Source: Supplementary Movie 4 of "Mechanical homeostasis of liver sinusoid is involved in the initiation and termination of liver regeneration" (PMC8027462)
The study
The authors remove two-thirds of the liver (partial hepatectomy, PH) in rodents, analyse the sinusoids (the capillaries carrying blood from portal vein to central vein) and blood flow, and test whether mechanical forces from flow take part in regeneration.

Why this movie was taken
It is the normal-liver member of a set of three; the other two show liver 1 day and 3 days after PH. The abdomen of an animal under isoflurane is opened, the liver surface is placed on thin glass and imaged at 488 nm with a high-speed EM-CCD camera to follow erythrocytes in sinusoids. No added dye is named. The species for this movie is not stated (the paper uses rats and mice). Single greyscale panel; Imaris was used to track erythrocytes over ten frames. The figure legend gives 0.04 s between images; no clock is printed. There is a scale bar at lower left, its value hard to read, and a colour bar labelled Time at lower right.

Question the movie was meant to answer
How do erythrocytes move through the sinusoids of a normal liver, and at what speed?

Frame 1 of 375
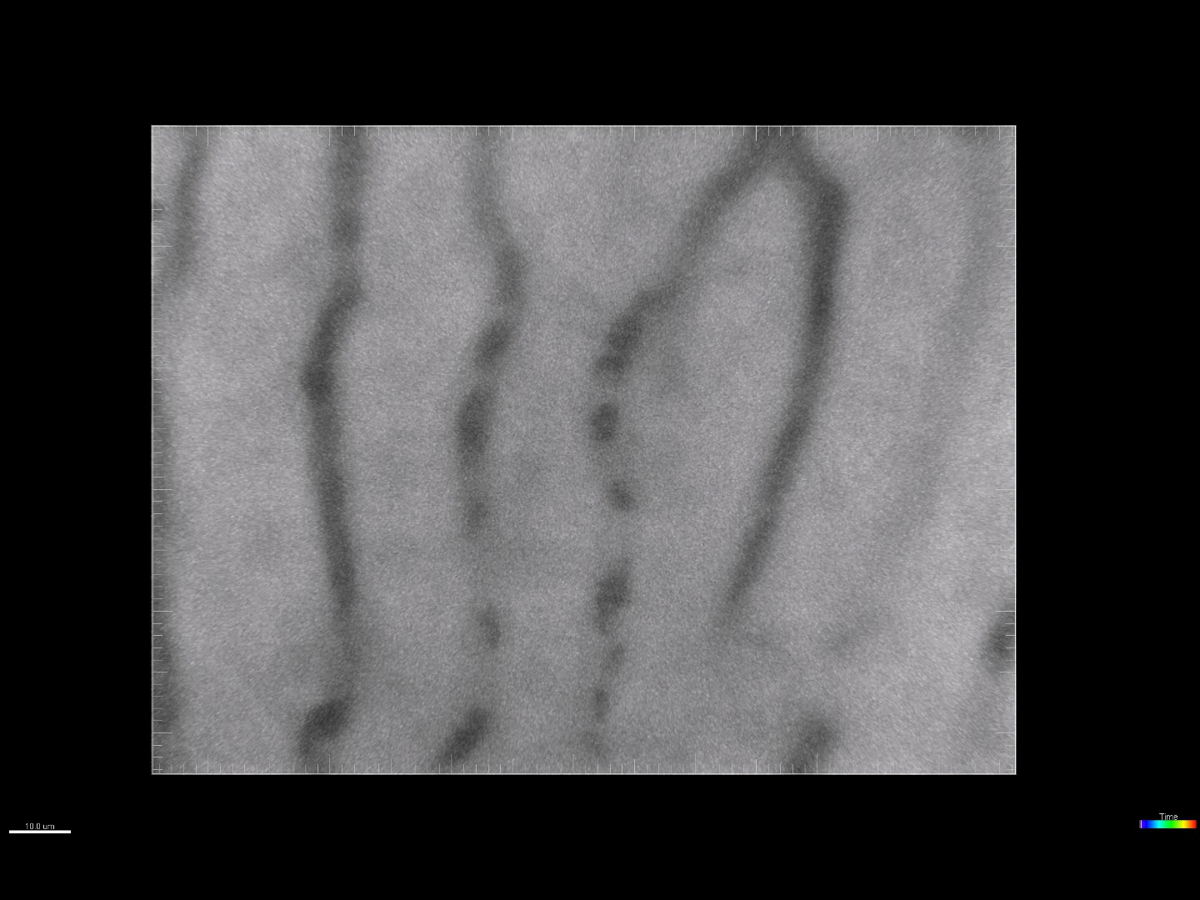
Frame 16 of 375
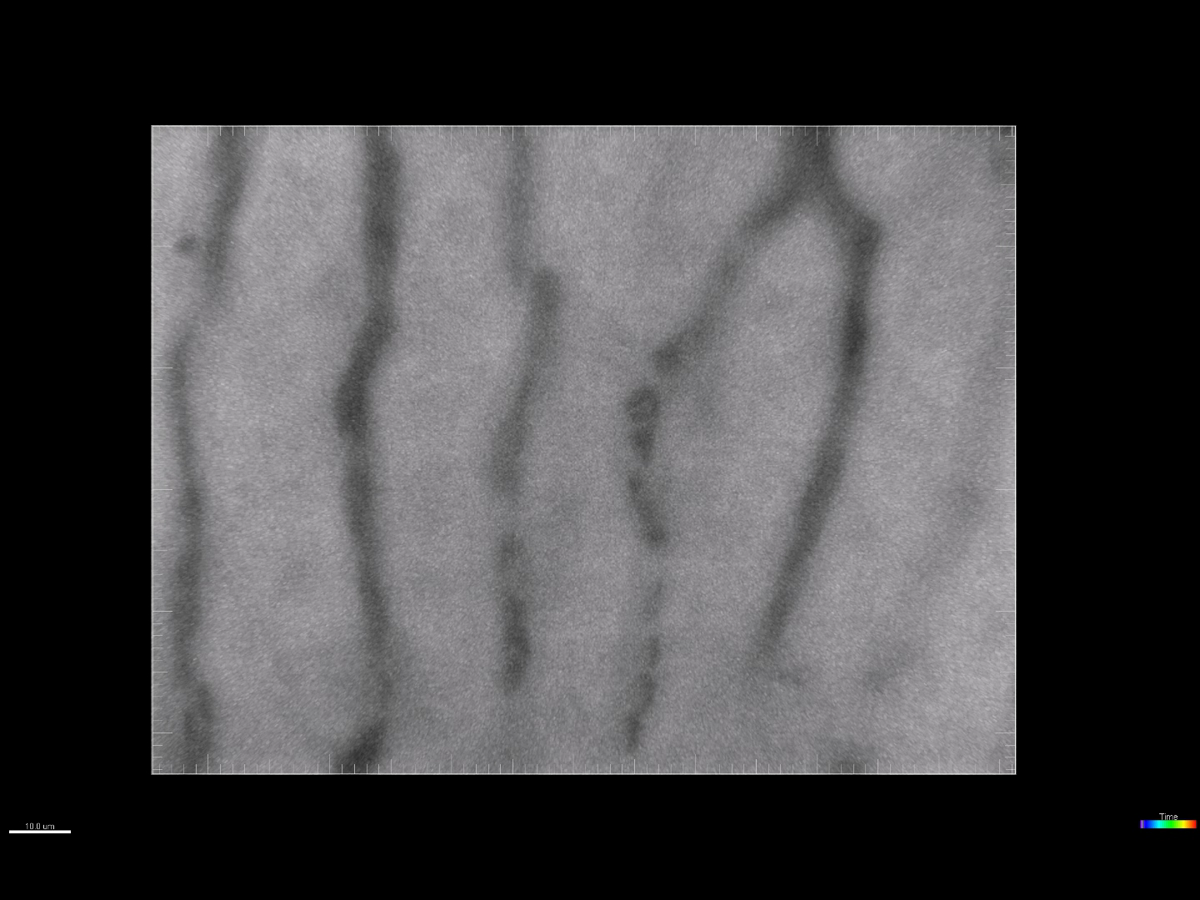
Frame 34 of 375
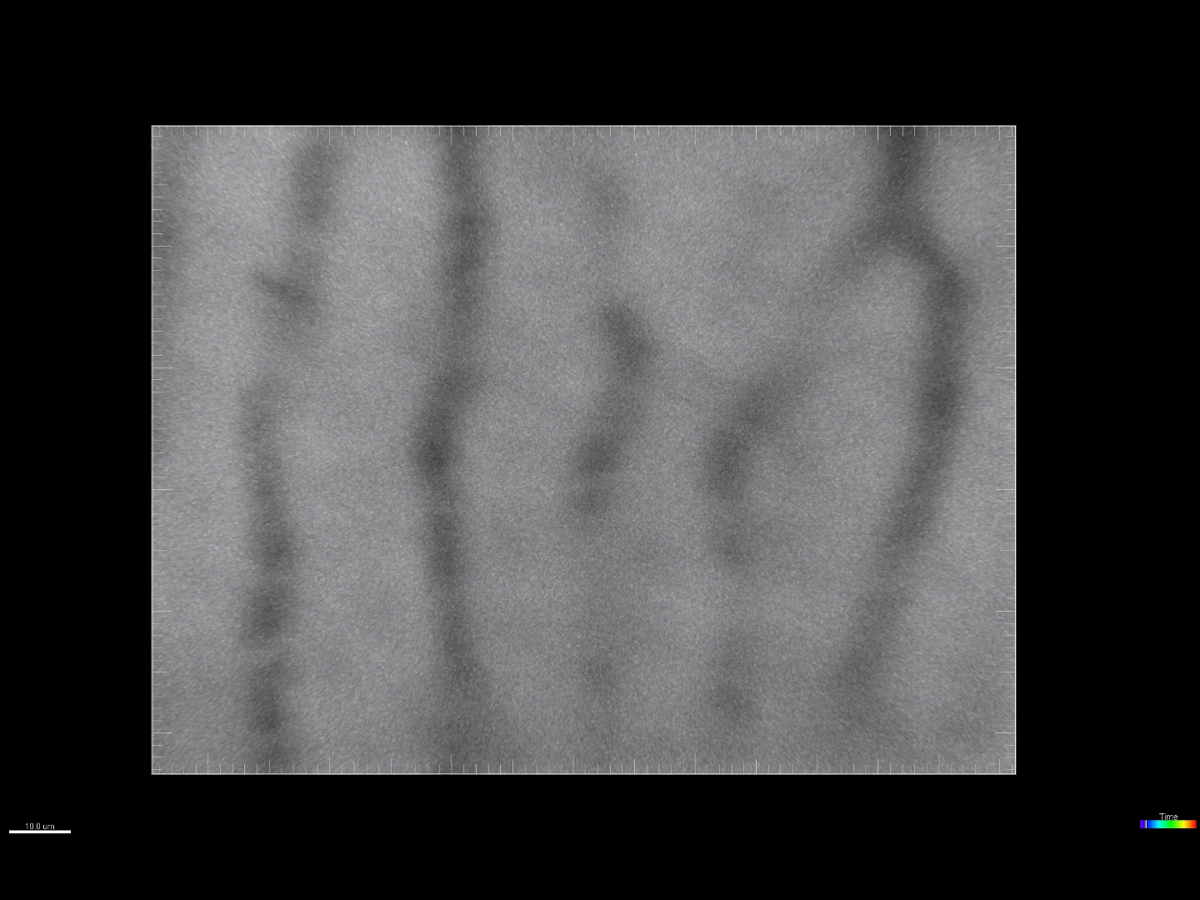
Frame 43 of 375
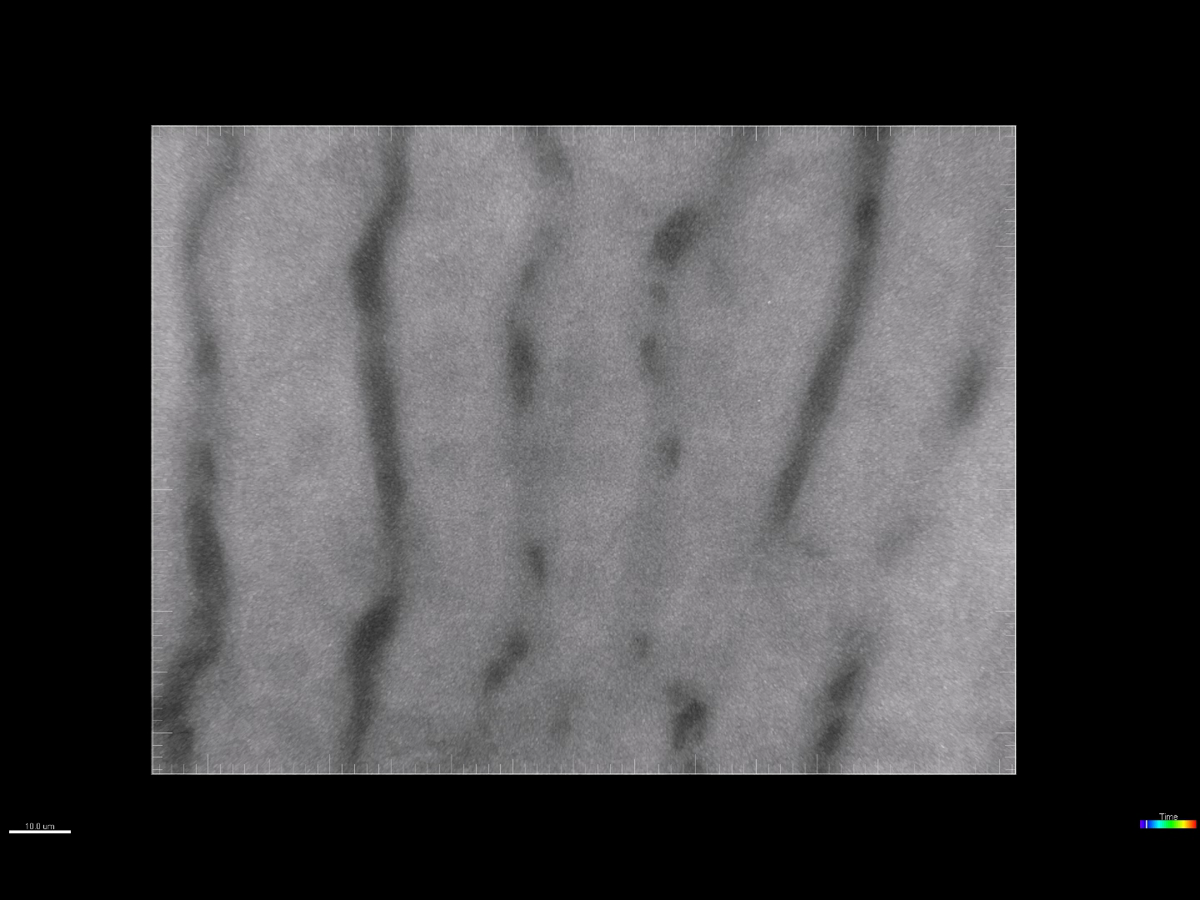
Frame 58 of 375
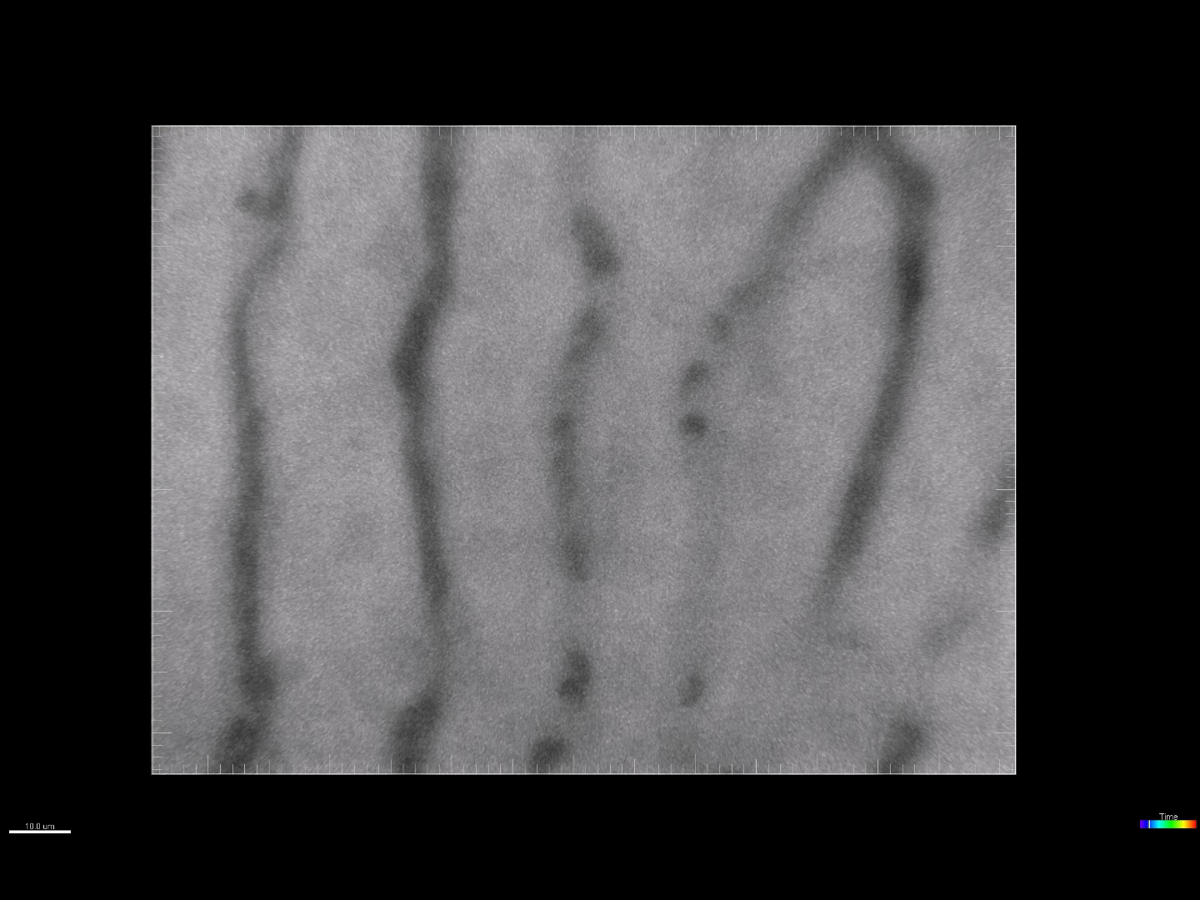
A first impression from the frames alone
One sinusoid of a normal liver runs down from creeping flow to complete erythrocyte stasis while its neighbours stay perfused. Seen against the walls: cells advance at about 40-50 µm/s early, about 20 µm/s around frames 58-100, under 10 µm/s by frames 145-187, and not measurably from frame 277 to 373. The limb is out of view or hard to follow for part of this time. Nearby columns keep exchanging cells throughout, and repeated breath-sized tissue shifts do not free the chain. Intermittent sinusoidal flow and leukocyte plugging are known. What deserves a second look is the gradual decay, with cells keeping open gaps and not jamming against an obstacle. That pattern fits a vanishing pressure difference better than a plug directly ahead of the leading cell, but the cause is inference.

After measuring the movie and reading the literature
Liver capillary stalls; a neighbour's inlet nearly stops
In one five-second movie of a normal rodent liver, a chain of red cells in one capillary slowed from about 50 µm/s to no measurable movement, and late in the movie the inlet of the capillary beside it was also almost still, while blood in the other four columns that could be checked kept moving.

What could not be tested comes first. Pressure, plasma and leukocytes were not imaged, the vessels upstream lie out of view, there is one normal-liver movie, and it ends before any restart. The cause is therefore open.

The movie asks how fast erythrocytes move through normal sinusoids. It stores every image three times, giving 125 images or about 5 s. Upper column C carried cells at roughly 105-210 µm/s, around the paper's 0.15 mm/s. I registered the movie to the tissue and followed six columns. The beaded limb, D, and the late chain lie on one path below the same fork, so the reader's main test of refutation failed.

Cells in D moved at about 50 µm/s until frame 55, 17-23 µm/s at frames 58-76, 11-16 µm/s at frames 88-118 and 0-5 µm/s at frames 142-169. In frames 277-352, about 1 s, the lead cell did not move measurably (-0.04±0.30 and -0.28±0.39 µm/s). D was out of view between about frames 188 and 273. Four of six columns (A, B, E, Z) kept changing in the same images, so the measure can see motion.

Several results narrow the reader's account. Speed was level before it fell. The chain did bunch: at frames 142-169 its lead cell stood still while followers closed up. Standstill holds for the lower chain only, because the upper limb still changed, in a direction I could not resolve. The neighbours did not all stay perfused: the inlet of adjacent column C, at 36-50 µm/s in frames 58-157, was at 1.4±0.4 µm/s in frames 322-352, while upper C still carried fast cells beyond a pale gap. That inlet was nearly still, not stopped, its record is short, and it showed no gradual decay.

A slow inlet below a fast segment suggests a side connection out of the focal plane, and two weak feeders side by side suggest lost driving pressure. I give this about 45%. An upstream obstruction would look much the same. A faint fixed band ahead of the D chain and the bunching keep local hindrance alive, and compression by the glass is not excluded.

The paper, in Fig. 2 and the passages I read, averages speed and does not mention stopped sinusoids. Non-perfused sinusoids are routinely scored in liver intravital work, nearest in PMC2750163. What remains is one timed, cell-by-cell example of a known behaviour, with a neighbouring inlet nearly still. Movies 5 and 6 are too coarse to show repeats.

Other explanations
1. Upstream obstruction or narrowing just out of view (leukocyte, Kupffer cell, swollen endothelium), about 22%. For: both inlets lie at the lower edge; a dark body lies below D at frames 43-49. Against: no identified cell; no label. It would also lower driving pressure, so it overlaps with the favoured reading.
2. Local hindrance at or ahead of the D lead cell, about 15%. For: lead cell 0.2±0.5 µm/s while the second moved 5.3±0.6; the fixed grey band ahead. Against: the lead cell, if it is the same one, later advanced about 4 µm; it does not explain the C inlet.
3. Glass contact, breathing, anaesthesia or light, about 13%. For: liver on glass under 1.5% isoflurane at 488 nm; breath shifts about every 45 frames. Against: other columns in the field keep moving. Selective pressure on two inlets is not excluded.
4. Registration, focus or vessel-swap artefact, about 1% for the D standstill. Against: same mosaic path, sharp images, and moving cells in the same images. For the C inlet the chance is higher, since its late record is short.

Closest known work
Nearest opened: PMC2750163 (passages), intravital rat liver work scoring non-perfused sinusoids as a share of visible ones, sham animals included. Same: non-perfused sinusoids are a routine score. Differs: a count, no cell-by-cell time course. What is left as new is only the timed slowing of one chain and the near-still inlet beside it.
PMC2410252 (opened): counts sinusoids containing flow in mice given acetaminophen. Same: perfusion differs between sinusoids. Differs: drug injury, hours.
PMC3932198 (passages): perfused sinusoids per field and white-cell speed in middle-aged mice; no stall time course.
PMC7527534 (passages): liver imaging review; nothing matching returned.
PMC8754422 (passages): brain capillary stalling, mostly from leukocytes. Same: single capillaries stop. Differs: organ, cause.
PMC12340613 (not opened, listed): transient capillary stalls in mouse cortex.
Intermittent sinusoidal flow and leukocyte plugging are established knowledge; my searches of open papers did not return their primary sources, so absence from print is not claimed.

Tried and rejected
Vessel swap between early and late views: rejected by the mosaic. Treating all 375 frames as 0.04 s apart: rejected, images are triplicated. Reversed flow in the late upper D limb: tested, no direction found, not claimed. Automated lag correlation: noisy in gaps and aliased in dense columns, so hand-linked peaks were used for D and the C inlet. Stalls in movies 5 and 6: inconclusive. Smooth decay in both vessels: not supported for C.

